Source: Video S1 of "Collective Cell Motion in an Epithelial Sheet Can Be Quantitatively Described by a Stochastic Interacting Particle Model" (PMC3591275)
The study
The authors grow Madin-Darby Canine Kidney (MDCK) epithelial cells to confluence in plastic wells partly masked by PDMS microstencils. Peeling off the stencil unmasks cell-free surface next to a straight-edged cell sheet, without scraping cells away. They record the cells' motion and compare it with computer simulations in which each cell is a moving point that interacts with its neighbours.

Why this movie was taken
It is the experimental example of cell motion and of the epithelium border; a companion movie shows a simulation. Single panel, greyscale transmitted light (looks like phase contrast; the mode is not stated), no fluorescent marker and no drug treatment mentioned. At the start the cell sheet is at the bottom and the free surface above. The paper gives 5 or 15 min between acquired frames and typically 40 h per experiment, but the interval and duration of this 41-frame file are not stated and no clock is seen in the frames supplied. The white bar at lower left is a scale bar of unstated length.

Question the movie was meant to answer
How do the cells and the border of the sheet move, and how does the border's shape behave, once free surface is available?

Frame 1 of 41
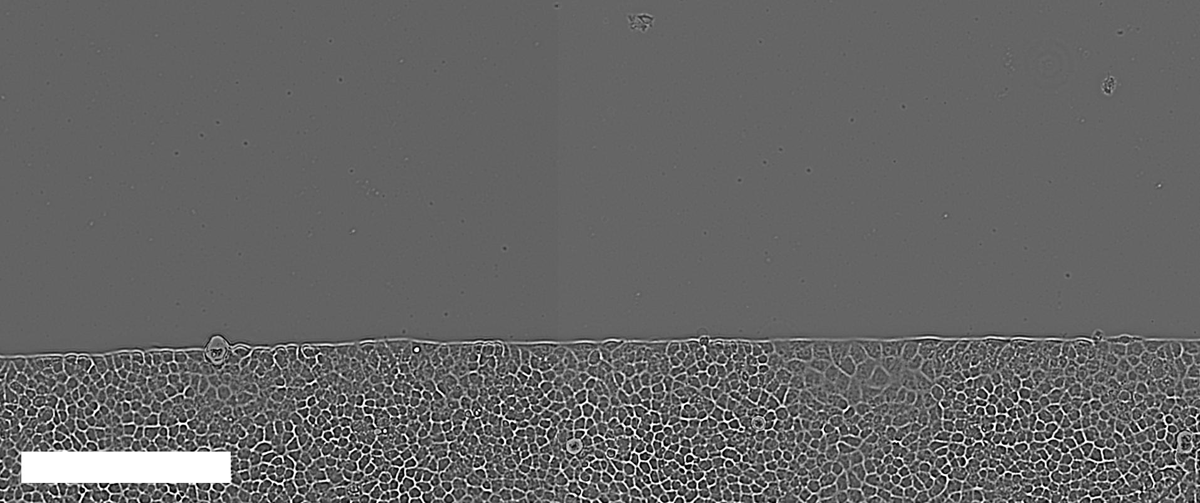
MDCK cells form a kidney-tubule-type epithelium, a single layer in which E-cadherin junctions couple each cell's actomyosin cortex to its neighbours' and integrins anchor the cells to the substrate. At confluence, crowding and contact inhibition are known to restrain both migration and division. Lifting the stencil removes that confinement without wounding, so any response should come mainly from the new free space rather than from debris or factors released by torn cells. In similar assays, edge cells extend Rac- and actin-driven lamellipodia, rows behind them also crawl and pull, and some fronts develop fingers while contractile actin cables hold other stretches smooth. The experiment asks how such coupled motion shapes the border.

Here the sheet is still in its confined state. Its cells are small, tightly packed polygons with bright, refractile outlines, suggesting tall cells, and the border is nearly straight, inherited from the stencil, with no obvious lamellipodia or leader cells. Density is not uniform: a patch near the edge holds broader, flatter cells, and the outermost rows have fainter outlines, so they may be thinner or already spreading. A few rounded cells, one at the border, could be dividing or dying; one frame cannot tell.

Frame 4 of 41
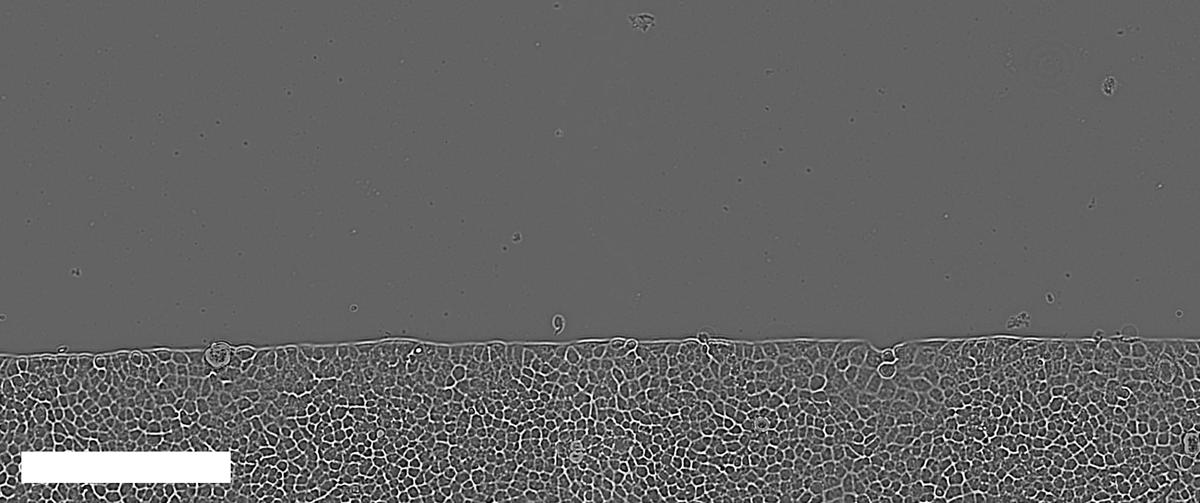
The sheet is still in a lag phase at its border: the cells now have free surface, but collective advance has not begun. Along most of its length the border stays where the stencil left it. In similar assays, cells first need to polarise, build new front adhesions and loosen crowding, which probably explains the delay.

The sheet is not at rest, however. Its deeper rows drift away from the free surface by roughly a quarter of a cell width, while the edge row stays put; contraction within the layer or the wandering flows usual in confluent MDCK sheets could both do this. Edge cells also rearrange. Several rounded bulges flatten into a smoother contour, consistent with firmer adhesion or tension along the margin; no broad lamellipodia are clear. Beside the patch of flatter cells, the border dips and deepens into a small notch, where rounded cells then stand out. Edge cells there have probably pulled back, through contraction, weak adhesion or mitotic rounding, so the border can retreat locally before it advances.

Deep in the sheet, one cell noted earlier as rounded now looks two-lobed, suggesting division, although its persistent rounding leaves a dying cell possible.

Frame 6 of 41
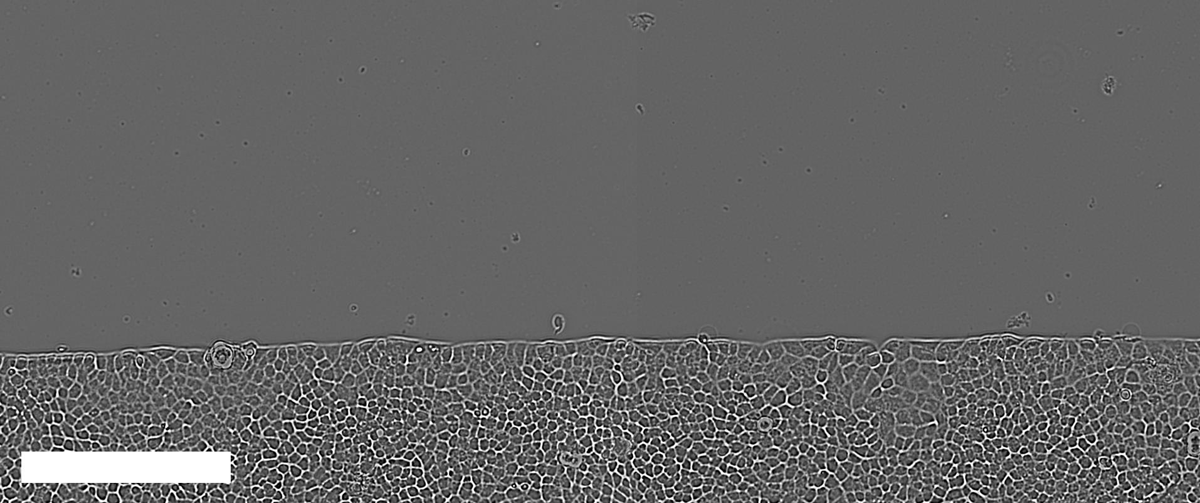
The border remains in its lag phase, but the cells are repairing the local defect in it. The notch beside the flatter patch narrows to a small cleft as its flanks draw together, while the rest of the front barely moves. The earlier retreat was therefore transient. Spreading of the flanking cells, contraction along the margin, or both could close the gap; without an actin label these cannot be separated.

The two conspicuous rounded cells in the notch give way to a short column of smaller, bright-edged cells leading inward from the cleft, and two pairs remain there. The rounded cells have probably divided, with their daughters drawn into the layer as the flanks meet, although cleavage itself falls between frames.

Behind the notch, cells in the thin patch look broader and fainter, suggesting that they are flattening and sharing the available area. The deeper rows keep drifting away from the free surface, so the outer part of the sheet is being stretched between a stationary edge and a retreating interior.

The two-lobed deep cell is still compact and refractile. Daughters would normally respread, so this persistence weakens my division reading and makes a dying or extruded cell more likely, though the frame interval is unknown.

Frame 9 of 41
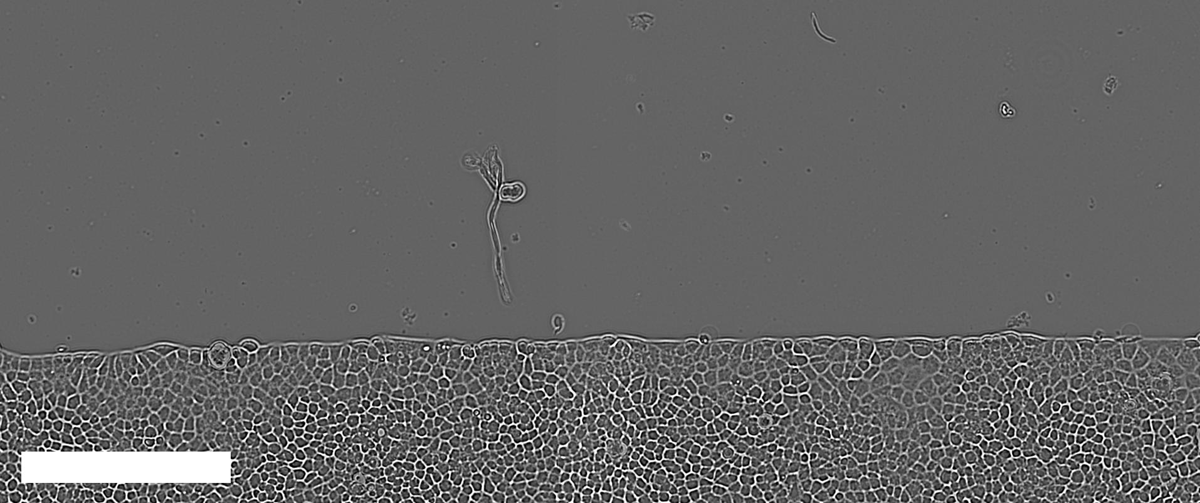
The sheet finishes mending its notch but still does not advance. The cleft beside the thin patch disappears, leaving a continuous margin, while the front stays near the stencil line. Gentle undulations several cells wide persist or sharpen, so neighbouring edge cells probably move as coupled groups, though no broad lamellipodia or leader cells are clear.

Movement inside the layer is ahead of border movement. Deep rows continue to slip away from the free surface, by about three-quarters of a cell width since the start. Cells in the thin patch remain large and faintly outlined, and broader cells now also lie near the margin at the far end, where several edge cells begin to lengthen toward one point on the border.

Near the margin, one cell rounds up conspicuously, then two smaller rounded cells occupy about that place before becoming less distinct. Division followed by respreading fits, but neighbours may have been confused. The deep two-lobed cell is no longer recognisable; loss after extrusion or late respreading could explain this, so its fate stays open.

A branched filament drifts in over the free surface carrying a rounded body, which then holds one position while the filament swings about it. The filament is not an outgrowth of the sheet; the body looks like a floating cell, or a pair, that has landed on the substrate.

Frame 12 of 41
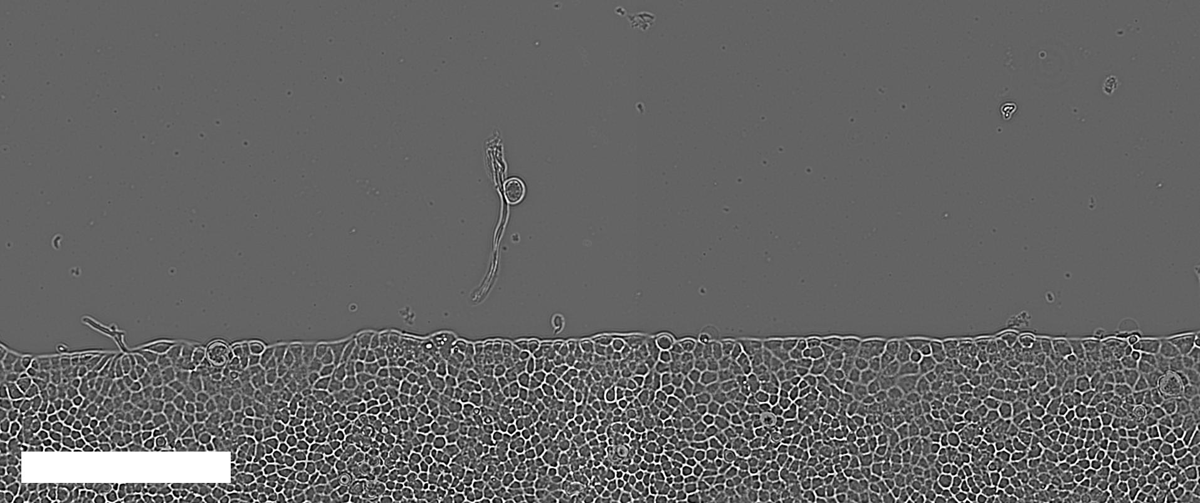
The sheet begins to leave its lag phase, most clearly in one place, while most of the front still holds near the stencil line. A group of edge cells several cell widths across pushes into a low, rounded bulge about one cell width high. No lone leader with a broad lamellipodium is clear, so cell-cell adhesion probably makes these neighbours advance together, by crawling, relaxed crowding or both. At the near end of the field the border also starts to rise.

Close to that end, cells elongate and fan in toward a point on the margin, which stays slightly indented. This suggests local contraction or anchorage pulling neighbours together. A rod-like body, probably debris, is caught at this point only after the fan is in place, so it does not start the pull.

Between the fan and the bulge, a large, granular rounded cell remains lodged in the margin, where it has sat since the start. That is too persistent for mitotic rounding alone and fits a dying or poorly attached cell held by its neighbours. Nearer the former thin patch, another cell rounds and a two-lobed pair then occupies its place, which fits division. The thin patch itself blends into its surroundings, so neighbours are probably evening out density before the whole border moves.

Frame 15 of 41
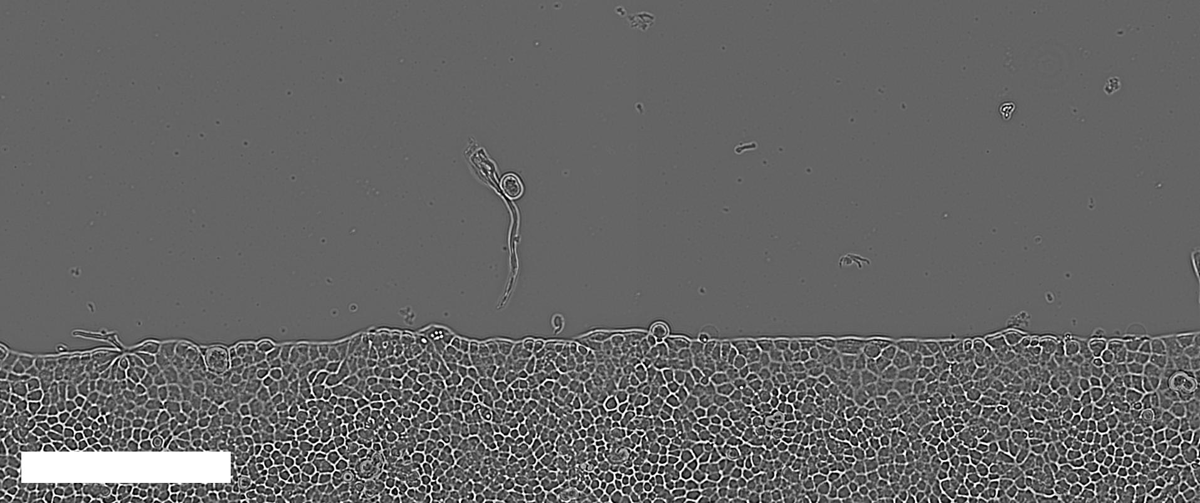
The sheet now advances at a second site, so the border is becoming uneven while most of it still holds near the stencil line. Beside the first bulge, a group of edge cells pushes out step by step into a low, broad shelf with a smooth, faint margin. That suggests flattened cells crawling together under a thin lamella, though protrusion and relaxation of crowding cannot be separated here. The stretch between the two bulges barely moves.

On the first bulge, the shoulder holding a cell with bright granules becomes more rounded and prominent. Cells behind its flank look more elongated, pointing obliquely toward it, which suggests that junctions are passing pull into the layer. The granules may be vacuoles or engulfed debris; whether that cell leads is uncertain.

At the end of the new shelf, a rounded cell stays compact and now protrudes beyond the margin: delayed mitosis, or a dying cell being expelled. The large granular cell lodged in the margin nearer the fan becomes oval and less refractile, without daughters; after so long a rounding, slow breakdown or engulfment by its neighbours fits at least as well as respreading. The fan's indentation persists, consistent with continued anchorage or contraction there.

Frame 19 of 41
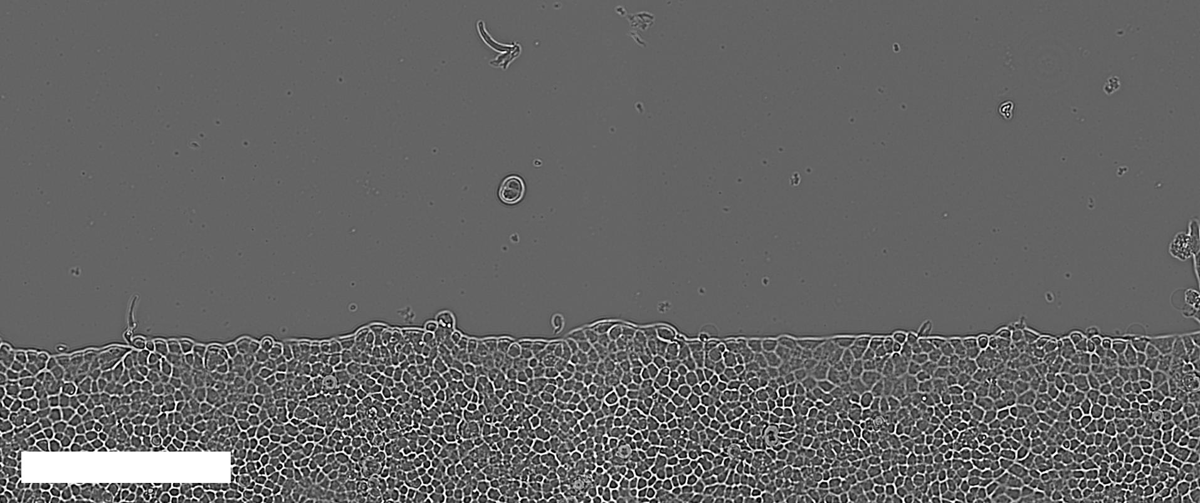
The second advancing group gains most here, turning its low shelf into a rounded bulge, while the first bulge creeps out by about half a cell width and much of the remaining border hardly moves. Its crest moves outward gradually under a smooth, continuous margin, again without a clear lone leader. Edge cells are therefore probably crawling while junctions and marginal tension keep them together. Fainter outlines behind the crest suggest some flattening there.

The protruding cell at the shelf's end becomes irregular, then spreads into a low dome beside another cell, and both join the margin. Division followed by respreading fits best, though cleavage is not clearly resolved; this argues against my earlier suggestion of expulsion. Farther along, another rounded edge cell gives way to two smaller ones, also consistent with division. Such divisions may supply cells locally, but migration need not depend on them.

On the first bulge, the shoulder cell rounds up and its fate is open. One half of the fan gives way: rounded cells bulge where long cells had converged, while the other half stays drawn in. The rod swings about one attached end, so it looks passively tethered rather than the source of pull. At the far end of the field, the edge of another cell group enters the free space from out of view, with a granular rounded body stuck to it.

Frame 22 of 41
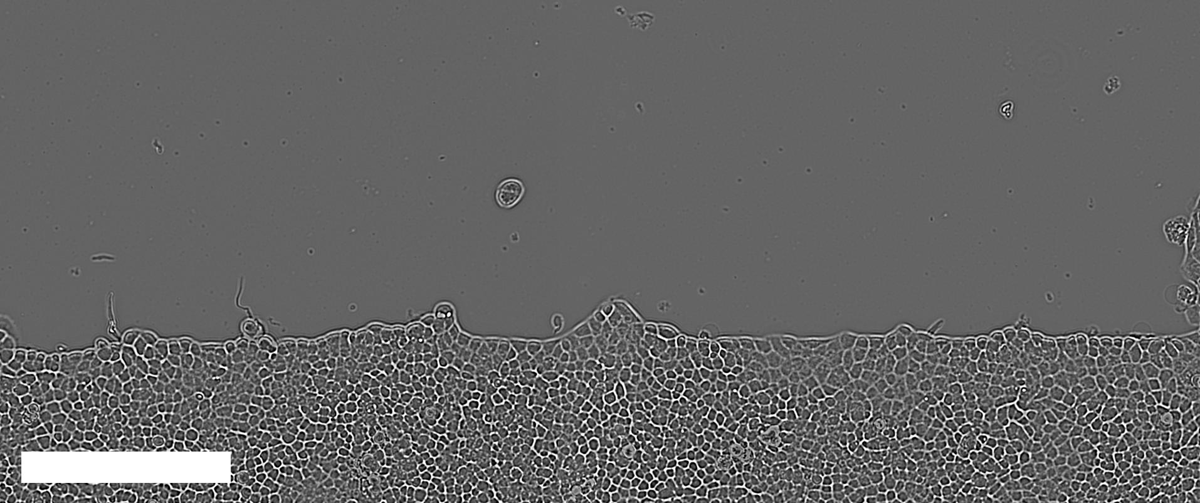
The second advancing group now becomes a pointed, finger-like projection. Its crest keeps moving outward and its broad dome narrows to a peak, while cells behind it broaden and their outlines fade, consistent with flattening and forward traction. The flanks straighten, and the border between the two projections forms a smooth, shallow concave arc that hardly advances. That shape suggests tension along the margin, perhaps from a contractile actin cable, restraining the cells between them.

At the peak, an edge cell rounds, then two compact, refractile bodies appear and become less prominent, probably a division. The group was already advancing, so division may add to the projection but did not start it. No broad leader lamellipodium is clear on it. The first bulge's rounded shoulder cell persists, its flank steeper.

The first clear leader appears elsewhere. At the near end of the field, where the border had bulged, an edge cell spreads a thin fan ahead of a multicellular group that is partly out of view. Close by, the rest of the fan of elongated cells disappears, and rounded cells bulge where the margin was indented. A local anchorage or contraction has probably released in two steps, although the rod remains at the margin.

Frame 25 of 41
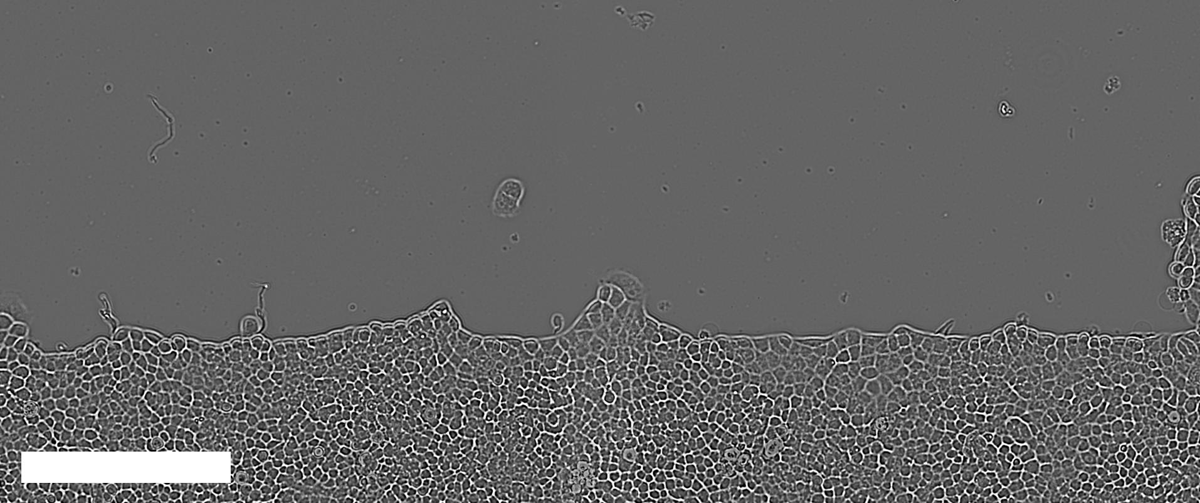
The second advancing group now acquires a leader-like cell. Next to the two compact cells at its peak, probably the recent daughters, an edge cell breaks through the smooth margin, first with a thin rim and then as a broad, faint fan, this group's first clear lamellipodium. Rac-driven actin assembly and new integrin adhesions probably power it. Because the group was already projecting, this cell did not start the finger; but the tip now moves about twice as fast as before, so it may strengthen the pull. In other MDCK sheets, cells behind a future leader raise their traction before it emerges (PMC6110746), which would fit this order.

Several rows behind it, cells enlarge and their outlines fade, which fits traction passing through junctions and flattening the followers. The concave flank stays smooth and the border beyond hardly advances, so marginal tension probably still confines outgrowth to the tip.

At the near end of the field, the leader's fan enlarges and the cells behind it follow by more than a cell width. On the first projection, the rounded shoulder cell flattens into a pointed tip without clear daughters, favouring respreading over division. In the free space, the isolated cell pair puts out a thin skirt at one end, showing that this surface supports spreading without the sheet.

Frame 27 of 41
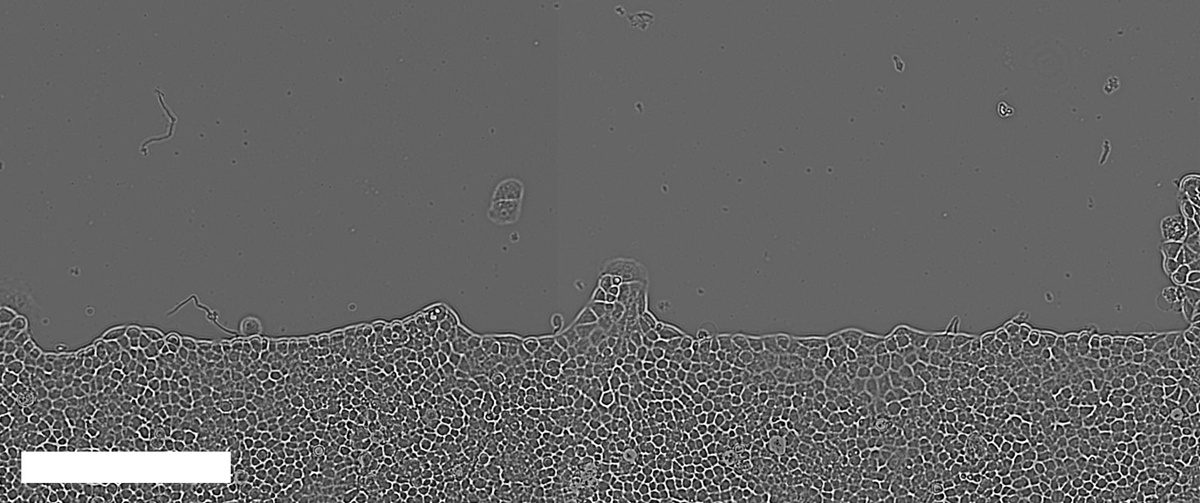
The second group now matures from a pointed bulge into a finger with a leader cell at its tip. The lamellipodium, which first emerged to one side of the peak, widens into a thin cap over most of the tip and keeps moving outward, so its actin-driven protrusion is being sustained by adhesion. Behind it, follower cells lengthen along the finger axis and their outlines grow fainter. This fits leader traction passing through junctions, though followers probably crawl too.

The finger narrows at its neck as one flank steepens almost to vertical. The smooth, bright flank margins barely move outward, which supports lateral tension confining advance to the tip, while the border on either side holds still.

Beside the leader, a compact cell rounds up, then several smaller cells occupy that place, suggesting another division. The first projection stalls and its tip blunts. At the near end of the field, the other leader also keeps spreading ahead of its group. In the free space, the isolated pair spreads further, its two cells still joined at a clear partition.

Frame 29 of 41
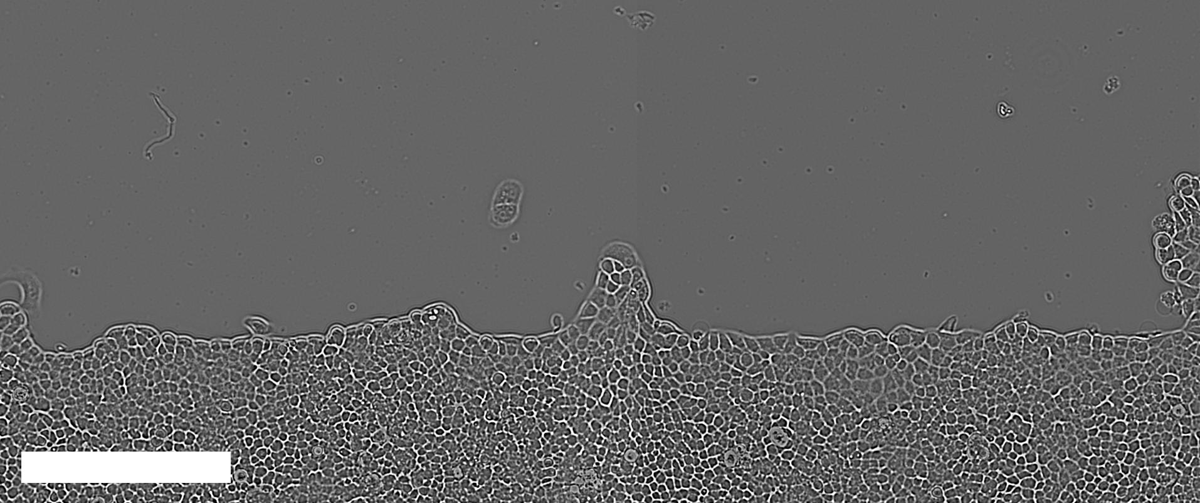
The finger keeps advancing under its leader, but it is tapering rather than simply lengthening. The lamellipodium draws into a narrower, rounded cap as the tip moves outward, so protrusion continues while its lateral spread shrinks, perhaps through tension along the rim. Just behind, small cells form a compact, bright-edged cluster, while those nearer the neck stay broader and fainter. Recent divisions may explain the cluster; followers are therefore not uniformly stretched by the leader's pull.

The nearly vertical flank I described does not last: it now slopes and carries rounded cells, so marginal tension does not hold it rigidly in place. The border beyond and the first projection barely advance.

At the near end of the field, the other leader begins to break away. A rounded gap opens between its rear margin and the cells behind it and then widens, while it stays attached only at one side. Its pull has probably exceeded what its junctions could hold, and the group behind stops moving as the gap opens. At the far end, the multicellular lobe that has been creeping in from out of view now meets the sheet at a smooth concave corner. Advance therefore remains concentrated in a few groups.

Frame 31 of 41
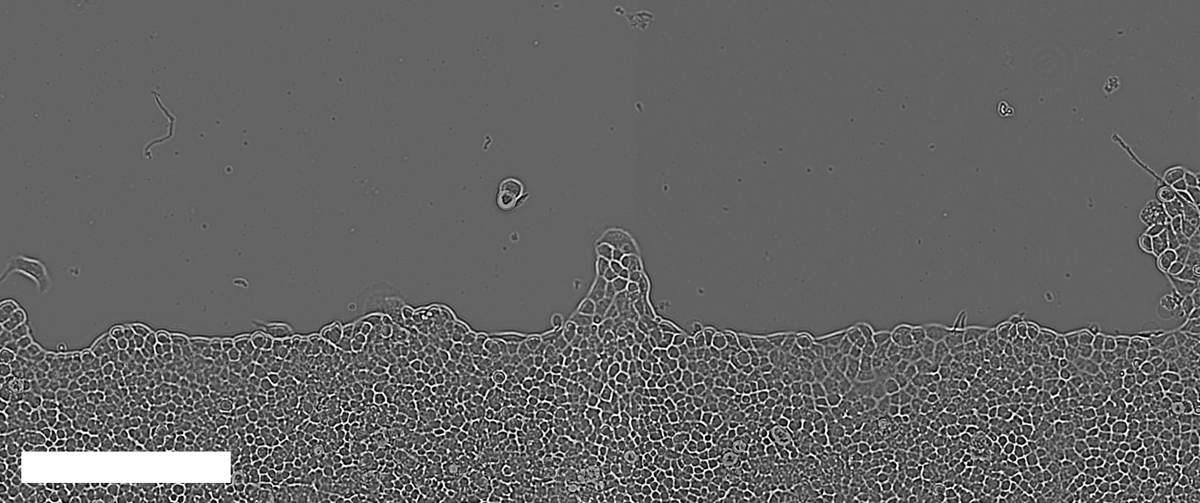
The sheet now starts another leader-like protrusion, on the first projection, which had stalled. Beside its granule-bearing shoulder cell, a very thin, ragged fan appears beyond the margin and then broadens, probably a lamellipodium driven by actin assembly. The cells beneath it have so far moved only slightly. As in the older finger, the leader emerges from a group that was already bulging.

That finger keeps lengthening: its leader's cap moves outward and the compact followers move with it, still joined. The concave margin between the two projections barely advances, as marginal tension would predict.

At the near end of the field, the leader pulls completely free of its group and becomes a separate crescent-shaped cell ahead of it. The group's edge rounds off and stays where it was, without putting out a new lamellipodium. This suggests that the group depended on its leader, although part of it lies out of view.

In the free space, one cell of the isolated pair rounds up, then its partner retracts too, undoing their spreading. Mitosis of sister cells is possible, but so is detachment or death.

